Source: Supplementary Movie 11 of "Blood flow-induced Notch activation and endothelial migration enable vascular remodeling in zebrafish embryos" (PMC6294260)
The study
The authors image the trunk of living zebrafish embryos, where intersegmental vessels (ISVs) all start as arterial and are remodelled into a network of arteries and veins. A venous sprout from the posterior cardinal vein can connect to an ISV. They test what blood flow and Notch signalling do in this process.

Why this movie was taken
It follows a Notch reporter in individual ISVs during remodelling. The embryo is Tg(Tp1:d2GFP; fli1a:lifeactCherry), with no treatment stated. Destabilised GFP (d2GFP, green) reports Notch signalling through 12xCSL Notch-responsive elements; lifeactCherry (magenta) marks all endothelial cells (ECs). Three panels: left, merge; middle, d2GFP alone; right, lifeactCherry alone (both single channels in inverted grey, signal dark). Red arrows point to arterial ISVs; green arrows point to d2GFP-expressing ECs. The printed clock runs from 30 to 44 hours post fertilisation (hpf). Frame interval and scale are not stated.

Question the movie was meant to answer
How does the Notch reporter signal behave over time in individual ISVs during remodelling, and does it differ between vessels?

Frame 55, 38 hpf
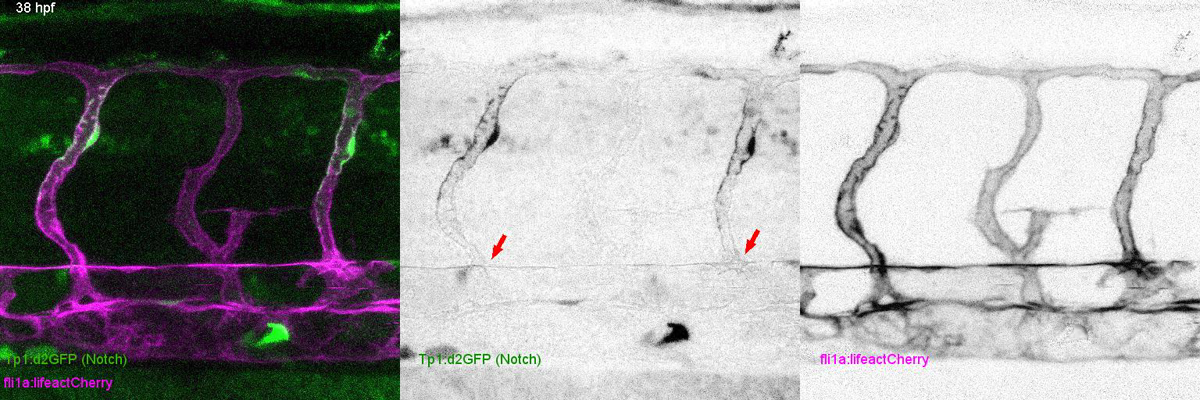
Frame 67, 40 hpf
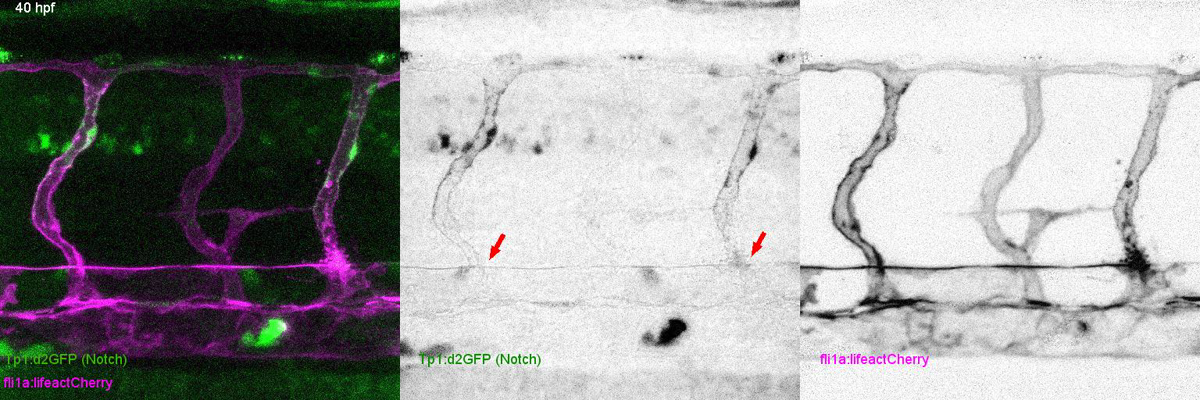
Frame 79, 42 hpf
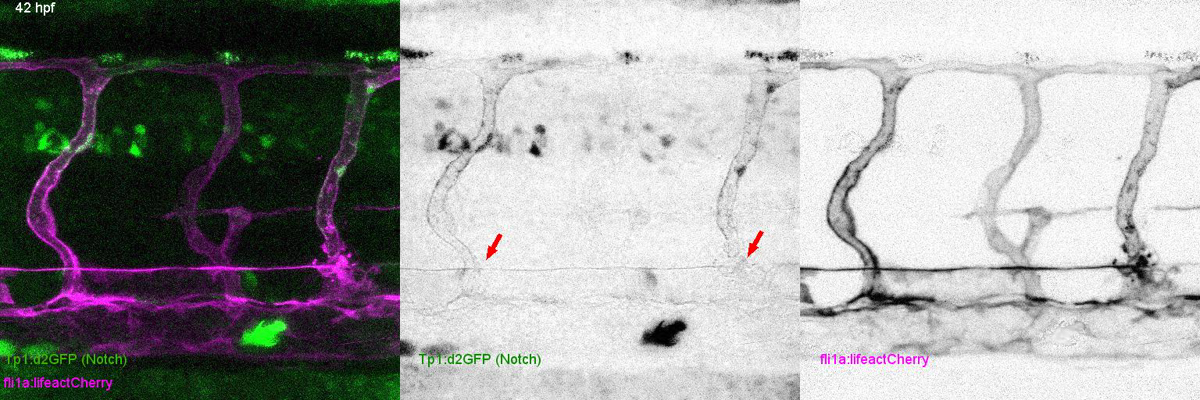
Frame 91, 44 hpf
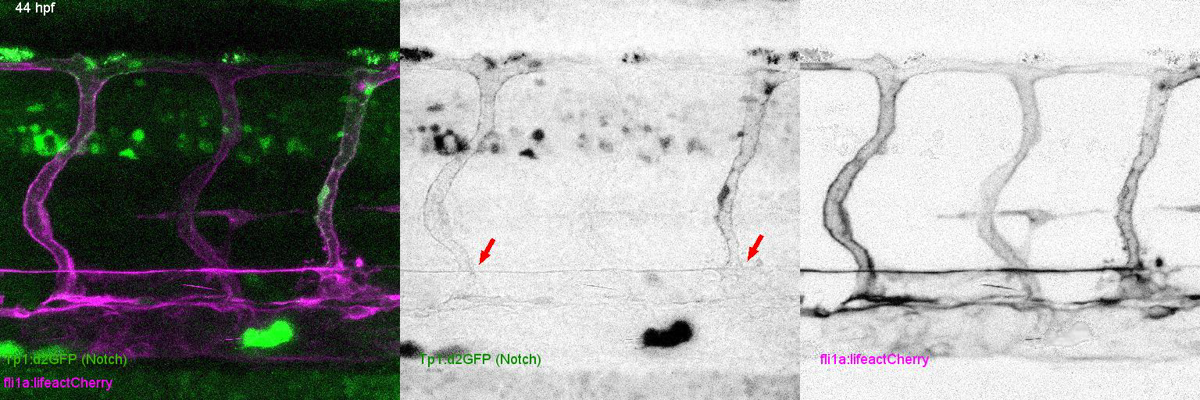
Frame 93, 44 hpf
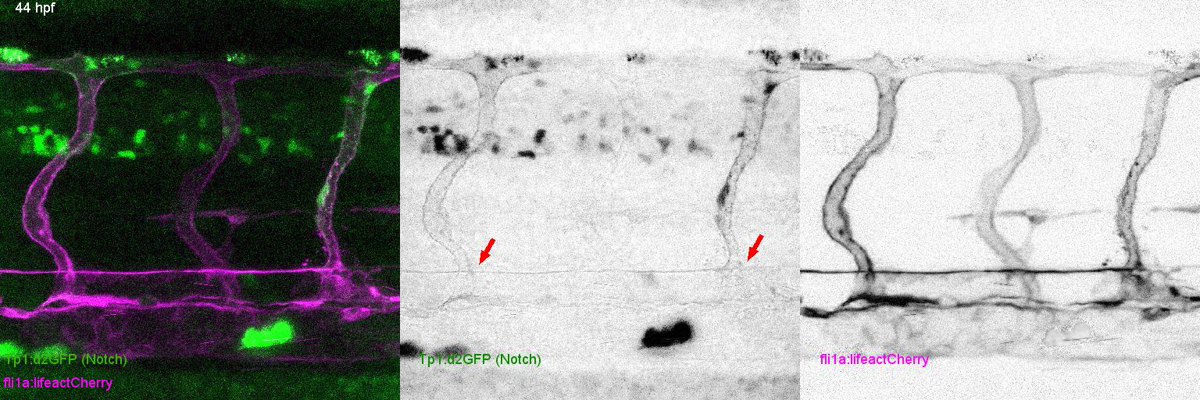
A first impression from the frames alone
Blebbing at an arterial ISV root may be the removal of a failed venous-sprout cell rather than damage to the artery itself. Seen: from the first frames the right ISV's root carries extra lifeactCherry-rich cells that hang from the aortic roof toward the vein and extend short processes, including a ventral finger around frames 45-58. At frame 64 the mass condenses. By frames 66-69 it is blebbed, with beads running up the lower stem, while the stem's outer walls stay continuous. By frames 87-93 the root is narrower, smoother and still attached. Known: many future arterial ISVs make venous contacts that are later lost. Inference: an elongated accessory cell joined to this root may have died or been shed, which would be a cell-death route to resolving a transient connection. Light damage, or death of an arterial cell, fits almost as well.

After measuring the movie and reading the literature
Artery root cell dies, yet the vessel survives
In one of seven small-artery roots watched in zebrafish embryos, a cell lining the artery wall shrank and broke into beads while the artery stayed attached at the same width, so the dying cell was part of the artery and not an extra vein cell visibly hanging below it.

What cannot be settled comes first. These films carry no death marker, nuclear label, junction label, lineage label or light-dose series. The kind of death, the number and origin of the cells, and the cause are therefore untested.

Zebrafish intersegmental vessels begin as branches of the aorta, and many later make a temporary link to the vein. The first reader saw a cell break up at an arterial root and suggested that a failed venous-sprout cell was being removed.

The event is real, in 1 of 7 arterial roots across five movies. At about 40 hpf, material at the right root condenses between frames 63 and 64, beads by 66-67, and is cleared by about 86. Bright area above the aortic roof rises from a mean of 124 px to 235 and falls to 14. Six other roots show nothing similar, two of them only sparsely sampled.

The proposed identity does not fit well. The bright material lined the lower stem: rows showing two walls drop from 0.88 to 0.10 in one frame, leaving a beaded cord inside a pale outline. Bright cells are at the stem base from frame 1. The pale sheet between root and vein, the best candidate for a sprout, persists (77 before, 106 at the end). In Movie 10 a sprout leaves an arterial vessel without blebbing. A venous cell built into the stem earlier is not excluded.

The vessel survives: stem width stays near 16-19 px and the root stays attached. Lumen and flow were not measured.

A Notch-reporter-positive cell above moves down afterwards, 39 px over 25 frames, the largest of six tracked cells. This looked like repair, but the test weakens it. Its sudden 15-px step is matched in 3 of 5 control cells. The rising green/red ratio is also no proof, since the vein's ratio rises too and the stem was as green earlier. I give repair 0.25.

The source paper shows this embryo only at 30, 36 and 46 hpf and mentions no death in the passages found. It says arterial cells do not migrate, yet its own velocity plot has about a third moving upstream. Supplementary Fig. 5 was not in the supplied file. PMC6737902 already lists cell death at the base of primary vessels, in embryos without venous sprouts. What is left as new is one case in which the artery stays attached. Light damage remains a serious cause. Ablating a single root cell, with a caspase and junction label, would test the rest.

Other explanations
1. Failed venous-sprout cell removed (first reader). For: cell d2GFP-poor just before death (green/red 0.137), and it touches material reaching the vein. Against: it lines the stem, base cells are there at frame 1, the vein-side sheet survives, the lower left arterial ISV has an even lower ratio (0.098), and the Movie 10 sprout detaches without blebbing. No lineage marker, so not excluded. 0.15.
2. Light damage as the cause. For: long two-colour imaging, one late isolated event. Against: 6 other arterial roots survived, under unknown and perhaps different doses. 0.35; compatible with the best explanation.
3. Programmed death of a root cell, an abortive regression of the aortic link. For: death at an ISV base is published. Against: no detachment or collapse here. 0.3; also compatible.
4. Blood cell, macrophage or display artefact. Against: bright walls vanish in one frame and beads follow them. A phagocyte may explain the compact body at 80-93. 0.05.

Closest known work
Nearest: PMC6737902 (opened). It lists cell death at the base of the primary ISV among regression behaviours scored in ccbe1 and ccbe1/dll4 morphants without secondary sprouts, reports transient venous connections in 77.5% of future arterial ISVs, and slight ventral movement of arterial ISV cells. Its supplementary figures were not opened. Same: death at an ISV base, ventral drift. Left as new: one case in an embryo with no stated treatment, in an ISV that stays arterial and attached.
PMC6031709 (opened): blebbing endothelial apoptosis in 8 of 55 brain pruning events; there the vessel is lost.
PMC3795766 (opened): 1-2 cells die in each regressing eye vessel while others migrate away; there the vessel is lost.
PMC4401649, PMC4401640: abstracts only, regression by rearrangement.

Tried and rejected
Blob count of beads: 19.06 before, 19.29 during visible blebbing; it fails on the visible case and is not used. Count of detached bright bits: confounded, high in Movie 9 left ISV without blebbing. Global-maximum soma position jumped to the printed arrow; replaced by a local tracker. The abrupt soma step as evidence for a death response: rejected after controls. Tissue drift as its cause: also rejected, vertical frame shifts 66-74 are at most 0.5 px. Rise of lower-stem green/red from 0.137 to 0.275 as proof of relining: not accepted, because the mid vein ratio also rises (0.068 to 0.124) as red dims, and the right lower stem was already 0.269 at frames 30-39. Low ratio as proof of venous identity: rejected. Vein body at 63-66 as the shed corpse: rejected. Literature searches for the same event found only the PMC6737902 category.

